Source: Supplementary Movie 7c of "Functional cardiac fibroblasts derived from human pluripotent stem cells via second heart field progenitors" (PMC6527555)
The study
The authors differentiate human pluripotent stem cells into cardiac fibroblasts and compare these with primary heart and skin fibroblasts, including when each is grown together with stem-cell-derived cardiomyocytes.

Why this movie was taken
It is one of a set of optical mapping recordings of monolayers with different fibroblast types and proportions. This one is a co-culture of 90% cardiomyocytes (from the H9-cTnT-GFP human embryonic stem cell line) and 10% human dermal fibroblasts from a healthy adult donor, grown on a silicone sheet. The cells carry FluoVolt, a membrane potential dye that brightens on depolarisation; grey level reports its fluorescence. Single panel, 80 x 80 pixels, the camera's full array. The methods give 10 s recordings at 200 frames per second and 37 °C; this file has 501 frames, about 247 distinct, so its time per frame is unsure. No clock or scale bar is known.

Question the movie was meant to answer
What electrical activity does a monolayer with 10% dermal fibroblasts show, how often, and how does any signal travel across it?

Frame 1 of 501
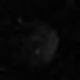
This culture is a cardiomyocyte sheet in which about one cell in ten is an adult dermal fibroblast. Stem-cell-derived cardiomyocytes are immature, and many depolarise spontaneously between beats. When one region reaches threshold, sodium and calcium channels open, and current passes through gap junctions to excite its neighbours, so an action potential can sweep the sheet before potassium currents repolarise it. The fibroblasts fire no action potentials of their own. In other co-cultures they can separate myocytes, or couple to them and load them electrically, slowing conduction, partly depolarising the myocytes or changing their rate. FluoVolt brightens as the membrane depolarises, so the recording tests where beats start, how often they come and whether the whole sheet follows.

At this moment most of the monolayer is probably at or near rest, because FluoVolt is low almost everywhere. A roughly rounded area is faintly brighter, most clearly in a crescent along one margin. Those cells may be slightly depolarised, at the start or tail of an action potential, but uneven dye loading or thicker tissue would look the same. The two small bright spots may be dye-rich cells or clumps. One frame cannot show direction or rhythm; the crescent's next change should separate these readings.

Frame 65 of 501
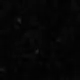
The cardiomyocytes in the rounded area have repolarised and the sheet is now between beats. Their FluoVolt signal sank over roughly the first 30 frames and then stayed near background, so the opening frame probably caught the late part of an action potential whose upstroke came before the recording. Fixed dye loading or thicker tissue can therefore be ruled out as the main cause of the glow. Underneath, calcium current was presumably shutting off while delayed-rectifier potassium currents pulled the membrane back down.

Cells along the crescent stayed depolarised longest, fading in place rather than passing the signal outward. They may have been excited last or have longer action potentials; without the upstroke, the two cannot be told apart. The surrounding area has not responded so far, so it may be unexcited or lack coupled myocytes. The small spots persist unchanged, which fits dye-rich debris or cells not following the beat. No new beat has begun.

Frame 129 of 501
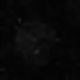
The cardiomyocytes of the rounded area are slowly depolarising again, probably as diastolic depolarisation toward threshold. FluoVolt leaves its lowest level around frames 65 to 75, is clear across much of the area by frame 108, and is still climbing at frame 129, when it has gained only about a twentieth of the range this display allows. The side near the upper bright spot rises about twice as much as the far side. An action potential upstroke takes milliseconds to tens of milliseconds in such cells, whereas this rise has lasted some 60 frames, at least 0.3 s at the stated rate, and no sharp front crosses the sheet. In immature myocytes, decaying potassium current, the pacemaker current and sodium-calcium exchange can produce such a ramp; which of these acts here is not shown.

Coupled fibroblasts could add depolarising current, and weak asynchronous activity is possible; baseline drift is less likely because the surroundings stay nearly flat. The response again stops at the area's edge, supporting a bounded excitable patch. The small spots barely change. No full beat has fired yet.

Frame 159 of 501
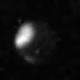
A pacemaking site in the rounded cardiomyocyte patch has reached threshold and started a beat that is spreading to its neighbours. FluoVolt first rises in a small spot near the patch margin at frame 139, on the side where the earlier ramp was strongest. This supports diastolic depolarisation over baseline drift, though it does not show which current drives it. The excited area then widens each step at about the same speed along the margin as inward; it becomes elongated because the edge lets it spread both ways along the margin but only one way into the patch. Gap-junction current presumably brings adjacent myocytes to threshold. Cells at the origin remain bright, so they are still depolarised while the front moves on.

Spread is slow: after 20 frames, at least 0.1 s at the stated rate, only about a fifth of the patch is excited. Immature myocytes with little sodium current, weak coupling or fibroblast loading could each explain this. By frame 159 a second, weaker active area appears farther along the margin. It may be an independent focus, or cells reached through a dim strand joining the two. The surrounding area stays silent.

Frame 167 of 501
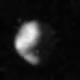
The beat now occupies roughly half of the patch, because the main wave and the second active area along the margin have joined into one depolarised region. FluoVolt in the second area climbs steadily from frame 159 and that area lengthens along the margin, while the stretch between the two brightens mostly from frame 160 onward. That stretch is clearly active by frame 167, so its earlier dimness was not simply poor dye loading. This weakens the idea that a dim strand carried the signal across and favours a second focus, probably myocytes already near threshold, though an unseen path remains possible.

The main front also advances inward, slowly, leaving a pocket of unexcited cells between the two arms. Current from both sides should help bring that pocket to threshold, unless fibroblasts or weak coupling hold it back. Cells behind the front stay depolarised, as expected during an action potential plateau. The far side remains near rest.

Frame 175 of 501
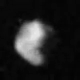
The beat has captured most of the pocket between the two arms, turning them into one broad front that faces the still-resting far side. FluoVolt rises progressively in the pocket from frame 168, beginning where the arms meet and working toward its open end. This suggests gap-junction current from both sides brought those myocytes to threshold, so any fibroblasts there did not prevent excitation. A small notch with mottled signal lags a few frames behind the cells on either side. Two converging fronts would leave such a last-reached strip even in uniform tissue, so it need not mark poor coupling or a fibroblast cluster.

Elsewhere the front advances only modestly, but by frames 174 to 175 a faint active strip appears ahead of it along the far upper margin. It may be another group of myocytes near threshold, or locally faster spread along the edge, although the margin beside the origin gave no such advantage.

Meanwhile, cells around the origin dim slightly, leaving the strongest signal nearer the front. They are probably starting to repolarise, although motion from contraction could contribute.

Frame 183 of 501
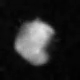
The beat is now carrying most of the far side, leaving only a wedge of resting myocytes between the two leading ends of the front. Myocytes in the strip along the far upper margin depolarise largely in place, and the main front reaches them by frames 182 to 183. The strip's FluoVolt takes about eight frames to rise, at least 40 ms at the stated rate, about the same as elsewhere behind this front. The rise is therefore no local peculiarity of the strip; little sodium current could slow it everywhere, but each point averages many cells and any smoothing of the recording would lengthen it too. Early edge conduction and a near-threshold group both remain possible.

The lagging notch fills by frame 178 or 179 and then holds a small bright spot, so a gap in the myocytes is now unlikely. Its delay is no longer than its distance from the origin predicts at the speed seen elsewhere, so neither weak coupling nor local fibroblast loading is needed to explain it.

Cells around the origin keep dimming while those nearer the front stay brightest. Repolarisation therefore seems to be following the activation order, though contraction could still contribute.

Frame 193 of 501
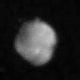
The beat has now reached nearly all of the patch, as the two leading ends of the front close over the last wedge of resting myocytes. FluoVolt fills the wedge progressively from both sides, mostly across frames 185 to 191, leaving only a small dim indentation at the far margin. Where the arms meet they should extinguish each other, since the cells behind each are still depolarised and presumably refractory. Capture has taken about 54 frames since the origin fired, at least 0.27 s at the stated rate.

The crossing is so slow that it takes about as long as much of an action potential. Myocytes around the origin passed half-recovery at about frame 183, some 40 frames after their upstroke, and keep only about a third of their signal while the far margin is still depolarising. The patch outline hardly shifts, which favours repolarisation, probably through rising potassium current, over contraction as the main cause. The bright spot in the former notch outlasts its neighbours, perhaps from a longer action potential or heavier dye loading.

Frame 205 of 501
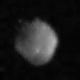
The beat has finished activating the patch and is now in its recovery phase. The last myocytes at the far margin depolarise by about frames 195 to 199, filling the dim indentation, so those cells were late rather than inexcitable. No unexcited region is left within the patch to sustain a returning wave, and none appears.

Repolarisation then spreads from the origin side toward that margin. By frame 205 myocytes near the origin have lost much of their FluoVolt signal, the middle is intermediate, and a crescent of last-excited cells remains brightest. This gradient is broad, unlike the sharper activation front, as expected when each cell's potassium currents slowly overcome its declining calcium current. Gap junctions probably smooth differences between neighbours.

The crescent's late recovery can be explained by late excitation alone, which favours that reading of the opening crescent if it is the same margin. The spot in the former notch dims with its neighbours but stays brighter, so heavier dye loading probably contributes.

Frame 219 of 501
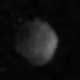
The patch is now well into late repolarisation, and cells near the origin are almost back at rest. FluoVolt there is only slightly above background by frame 219, about 80 frames after the beat began. From first rise to near rest, the local action potential therefore lasts roughly 0.4 s at the stated rate, although no clock confirms that rate.

The middle and the crescent of last-excited myocytes also dim throughout the interval, rather than waiting for a recovery front to arrive. Each cell therefore seems to repolarise on its own schedule, probably as potassium current increasingly outweighs calcium current, with the crescent lagging because it fired late. The bright spot in the former notch fades roughly in proportion to its neighbours, which supports heavily loaded cells following the beat over debris or an unusually long action potential. No part of the patch re-excites, and the surroundings stay silent.

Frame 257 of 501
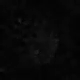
The patch has finished repolarising, and almost all its myocytes are back near rest. FluoVolt falls everywhere through frame 238 and the origin side reaches background first. The last-excited crescent fades in place and is barely visible by frames 251 to 257. Potassium current has presumably outlasted calcium current throughout.

The crescent fired about 50 frames after the origin and recovers about 45 frames after it, whether judged at half or at four-fifths recovery. Its action potentials are therefore nearly as long as those elsewhere, about 35 frames to half-recovery against 37 to 40 around the origin. Repolarisation follows activation almost one for one; gap-junction current from already recovered neighbours, or regional differences, could account for the few frames of shortening.

The spot in the former notch remains after its neighbours have dimmed, now beside a dark rim. My view that heavily loaded cells simply follow the beat is therefore incomplete: slight tissue movement, perhaps relaxation, could displace a fixed bright feature. No new ramp or beat is evident, and the surroundings remain silent. The patch passes closest to its opening appearance at about frame 247, so if the movie opened on this margin in late recovery, the cycle is roughly 245 frames.

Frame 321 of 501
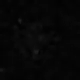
The patch is now in diastole: its last-excited myocytes finish repolarising and no new beat begins. The remaining FluoVolt signal in the crescent shrinks to a few points along its margin by frame 278 and is almost gone by frame 289. Nothing re-excites afterwards, as expected if every cell was captured once and recovered, leaving no active region to start re-entry. Resting potassium current presumably holds the membrane down while sodium-calcium balance recovers.

From about frame 300 the patch as a whole begins to brighten very slightly, by about as much as it had early in the ramp before the last beat, and its middle looks faintly mottled. This is probably the start of another diastolic depolarisation, though it is still weak. If the roughly 245-frame cycle holds, the next firing would be due near frame 385.

The former-notch spot and its dark rim persist throughout this rest, so ongoing relaxation no longer explains them well; a fixed dye-rich feature or lasting small displacement is likelier.

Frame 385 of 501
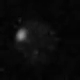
A second beat has started: myocytes at the patch margin have fired after another slow diastolic depolarisation. FluoVolt climbs steadily across the patch from the start of this interval, and rises about twice as much on the side near the upper bright spot as on the far side. A strip along that margin becomes slightly stronger by frames 364 to 374, a spot within it breaks away at about frames 375 to 377, and it is a compact, strongly depolarised group by frame 385. A gradual ramp followed by a much faster upstroke in the same region fits spontaneous pacemaking, probably with regenerative calcium and sodium current taking over at threshold.

The focus lies in the same place as the first, so this margin is probably the dominant pacemaker. The cycle is about 237 frames, slightly shorter than I predicted, or about 1.2 s if the file keeps the stated rate. The rest of the patch shares the ramp but has not yet fired, no second focus is evident, and the surroundings remain silent.

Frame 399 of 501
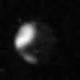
The second beat is spreading from its marginal focus into neighbouring myocytes, largely repeating the first beat's route. The depolarised group expands steadily, at about the same speed along the margin as inward, and its FluoVolt stays high behind the front, consistent with a plateau while gap-junction current recruits cells ahead.

A separate area farther along the margin again activates before the stretch between is strongly depolarised: it is faint at frame 392, clear by 394, and joined by a dim strip by 397 to 399. Its lag behind the focus, about 15 to 17 frames, is close to the first beat's 17 to 18. My earlier preference for an independent second focus is therefore too strong, because recurrence with a similar delay also fits a hidden conduction path. A shared diastolic ramp bringing two sites to threshold in sequence remains possible.

The pocket between the arms has again not yet fired. It is simply farther from the focus, and the second area's head start makes it look late by contrast, so its position needs no weak coupling or fibroblasts to explain it. The far side remains near rest.

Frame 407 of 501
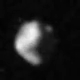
Two wavefronts are merging in the second beat, and a third group of myocytes has begun to depolarise on its own across the patch. The stretch between the two marginal arms fills in by about frames 404 to 406, and the inner end of the pocket follows, presumably with gap-junction current arriving from both sides; its open end still lags.

The new group lies along the far upper margin, well ahead of the main front. FluoVolt is barely raised there at frames 402 to 403, then the spot brightens and widens through 407, while the cells between remain dim. In the first beat, this region activated only after most of the pocket had filled; now it precedes that. A fixed hidden path should give a more constant order, so the change favours local pacemaking in myocytes close to threshold, though variable conduction through unresolved cells remains possible.

Around the origin the signal is already softening, again suggesting early repolarisation in activation order.

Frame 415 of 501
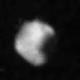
The second beat has recruited the remaining pocket and joined up with the third active group, leaving one concave front around the resting far side. The open end of the pocket depolarises progressively through about frame 412, leaving only a shallow indentation. The mottled notch is less distinct than in the first beat, but its cells again fire two or three frames after those on either side. That repeated small lag is what two fronts converging from the arms would leave, so it is not evidence of block.

Myocytes in the third group grow brighter and extend along the margin, but recruit few cells inward. A small group probably supplies too little gap-junction current to excite the many resting neighbours around it quickly. The stretch between it and the main front is still intermediate at frames 411 to 412, then fills by 415, probably with current from both sides. This merger does not show how the group started, so local pacemaking remains only the favoured reading.

FluoVolt continues to soften on the origin side, consistent with early repolarisation while the far side still awaits excitation.

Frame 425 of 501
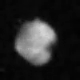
The second beat is now capturing the far side, leaving a small wedge of resting myocytes at the margin. The third group and the main front have become one broad arm: the cells inside that group, which it had barely recruited, depolarise by about frames 420 to 422 as the main front arrives. The opposite arm also lengthens along its margin. Myocytes in the narrowing bay between them probably receive gap-junction current from several sides, which should help bring them to threshold.

The wedge lies in much the same place as the first beat's, and is reached about 40 to 50 frames after the focus fired, close to the earlier timing. An early third group therefore changed the local order without clearly shortening overall capture.

FluoVolt keeps falling around the origin, while the later-activated marginal area beside it stays brighter, as expected if repolarisation follows activation order. The former-notch spot stands out again as its neighbours dim, favouring a fixed feature such as heavy dye loading.

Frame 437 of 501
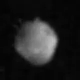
The second beat has captured the whole patch, and recovery is already under way behind it. The last myocytes in the far-margin wedge depolarise from both sides: the bay is narrow by frame 429, a slight indentation by 431 and filled by about 433. The meeting fronts find only depolarised, presumably refractory cells beyond, and no returning wave appears. Complete capture took roughly 48 to 59 frames after the focus fired, about as long as in the first beat, so the early third group still gave no clear overall gain.

FluoVolt meanwhile falls over most of the patch, lowest beside the origin, leaving the last-excited crescent brightest. A small area near the far upper margin also dims ahead of its surroundings from about frame 433. If these are the early-firing third-group cells, their head start would explain it, with potassium current already overtaking calcium current there; shorter local action potentials or uneven dye loading remain possible.

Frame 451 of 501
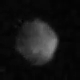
The second beat is repolarising across the whole patch, again in roughly the order the cells were excited. FluoVolt falls at every frame and everywhere at once: the origin side is only modestly above background by frame 451, about 66 to 77 frames after its focus fired, while the last-excited crescent has dimmed but is still strongest. This repeats the first beat's time course, so the action potential looks stable from beat to beat, with potassium current presumably overtaking calcium current locally.

The dim area near the third group blends into its neighbours by about frames 444 to 446, so an early start there left no lasting difference; gap-junction current probably evens it out.

Dark partners sharpen beside the small spots near the origin, and a dark rim reappears beside the former-notch spot. Contraction lagging the voltage could shift these features, so I was too quick to favour a fixed feature there, though fading neighbours also raise contrast. No re-excitation appears.

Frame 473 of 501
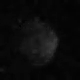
The second beat is almost over: most myocytes are back near rest, and only the last-excited crescent is still clearly, though weakly, depolarised. FluoVolt falls in place across the whole patch. The crescent's excess over earlier-excited regions shrinks as every cell nears rest, but in time it is not really catching up: it passes half-recovery about 43 frames after the origin, having fired about 49 frames later. Its action potential is thus only slightly shorter, perhaps because its own potassium current is helped a little by gap-junction current flowing to repolarised neighbours.

The patch reaches this state about 95 to 100 frames after the focus fired, close to the first beat's timing, so recovery remains repeatable despite the early third group. A faint patch with a crescent is also approaching the movie's opening appearance, though it is still somewhat brighter, strengthening the view that the recording began late in an earlier beat and that the rhythm is fairly regular.

The former-notch spot dims greatly but persists weakly, consistent with voltage-following cells plus a small fixed or motion component. No new ramp appears, and the surroundings stay silent.

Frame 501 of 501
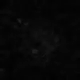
The patch completes its second repolarisation and returns to diastole, closing the recording as it did after the first beat. FluoVolt in the last-excited crescent fades in place: it is a thin margin by frame 487, and only faint remnants are left by 496 to 501. Potassium current has presumably brought even these late myocytes near rest. No ramp or re-excitation follows, as expected this early in the cycle.

The former-notch spot stops dimming while its neighbours keep falling, so its voltage-independent part is larger than I last suggested. A small spot emerging near the origin beside the upper bright spot is probably similar, or shifted by relaxation, since it does not spread.

Overall, this culture shows two full beats about 237 frames apart, starting at one margin and slowly capturing a bounded patch despite variable local activation. The surroundings never respond, but the paper's recording without fibroblasts also shows a rounded patch, so that outline alone says nothing about the dermal cells. This movie by itself cannot show how much the fibroblasts contribute to the slow, uneven spread.

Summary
This culture beats by spontaneous pacemaking followed by cell-to-cell spread. FluoVolt shows one rounded patch of myocytes recovering, probably from an earlier beat, at frame 1 and near rest by about frame 45. From about frame 70 the patch depolarises slowly, presumably toward threshold. A marginal focus fires at frame 139, a second marginal area joins by frame 167, and the whole patch is captured by frames 195 to 199. Repolarisation follows activation order and is nearly complete by frame 257.

A second ramp begins at about frame 300, and the same site fires at about frames 375 to 377. A third group activates early (frames 402 to 407), the patch is captured by about frame 433, and it is near rest again by frame 501. Calcium and sodium current, gap-junction coupling and then potassium current presumably drive these steps; the movie shows only voltage. Each crossing takes between a fifth and a quarter of the cycle, nearly as long as a local action potential, so the origin is more than half recovered when the far margin fires.

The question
Activity is clear: two complete beats 237 frames apart and the tail of another. Frames during the beats are not repeats, so if the file keeps the stated 200 per second, the cycle is about 1.2 s, or 50 beats per minute; no clock confirms this, and two beats are few. The signal starts at one margin (frames 139 and 376) and crosses toward the opposite one, with separate areas merging along the way (frames 159 to 167, 397 to 415) and the far margin last (frames 193 to 199, 425 to 433). No re-entry appears. The surroundings stay silent; the 100% cardiomyocyte recording (Movie 6) also shows a rounded patch, so the outline need not come from fibroblasts.

Movie 6 and those with 10% stem-cell-derived or adult heart fibroblasts (7a, 7b) suggest that spread here is slow. If frame rate and scale are shared, the front moves about a quarter as fast as in pure cardiomyocytes, roughly a third as fast as with stem-cell-derived and two thirds as fast as with adult heart fibroblasts. With 50% dermal fibroblasts (8c) it is about half as fast again. That fits a fibroblast effect, but these are single cultures. In other work, coupled non-excitable cells slow conduction by adding capacitance and by partly depolarising myocytes (PMC7113375).

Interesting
First, activation appears at separate sites. The second marginal area follows the focus by 15 to 18 frames in both beats and fires about four to six frames before the front could reach it through the visible stretch. The third group barely leads the front in the first beat and clearly leads it in the second. This could be several pacemakers sharing a ramp, or unresolved conduction paths. Multisite activation is fairly certain; its cause is not. Higher-resolution mapping, paced from different points, could distinguish them.

Second, action potential duration is nearly uniform. Local signals take about 37 frames to half-recovery and 54 to four-fifths in both beats; the last-excited crescent is shorter by only about three to five frames. The recovery gradient is therefore mostly the activation gradient carried forward. I am fairly sure of this; pacing from the crescent should reverse the gradient if so, and would show whether coupling causes the small shortening.

Third, conduction from the focus is slow but even. Apart from areas led by the other sites, delay grows almost in proportion to distance, both along the margin and inward. The inward pocket that looks late is no slower than the rest: it is where two fronts converge. The slowness therefore seems spread throughout the patch, as expected from immature myocytes or dispersed fibroblasts and not from one fibroblast cluster. Staining the mapped culture for fibroblasts, cTnT and connexin 43 could test this.

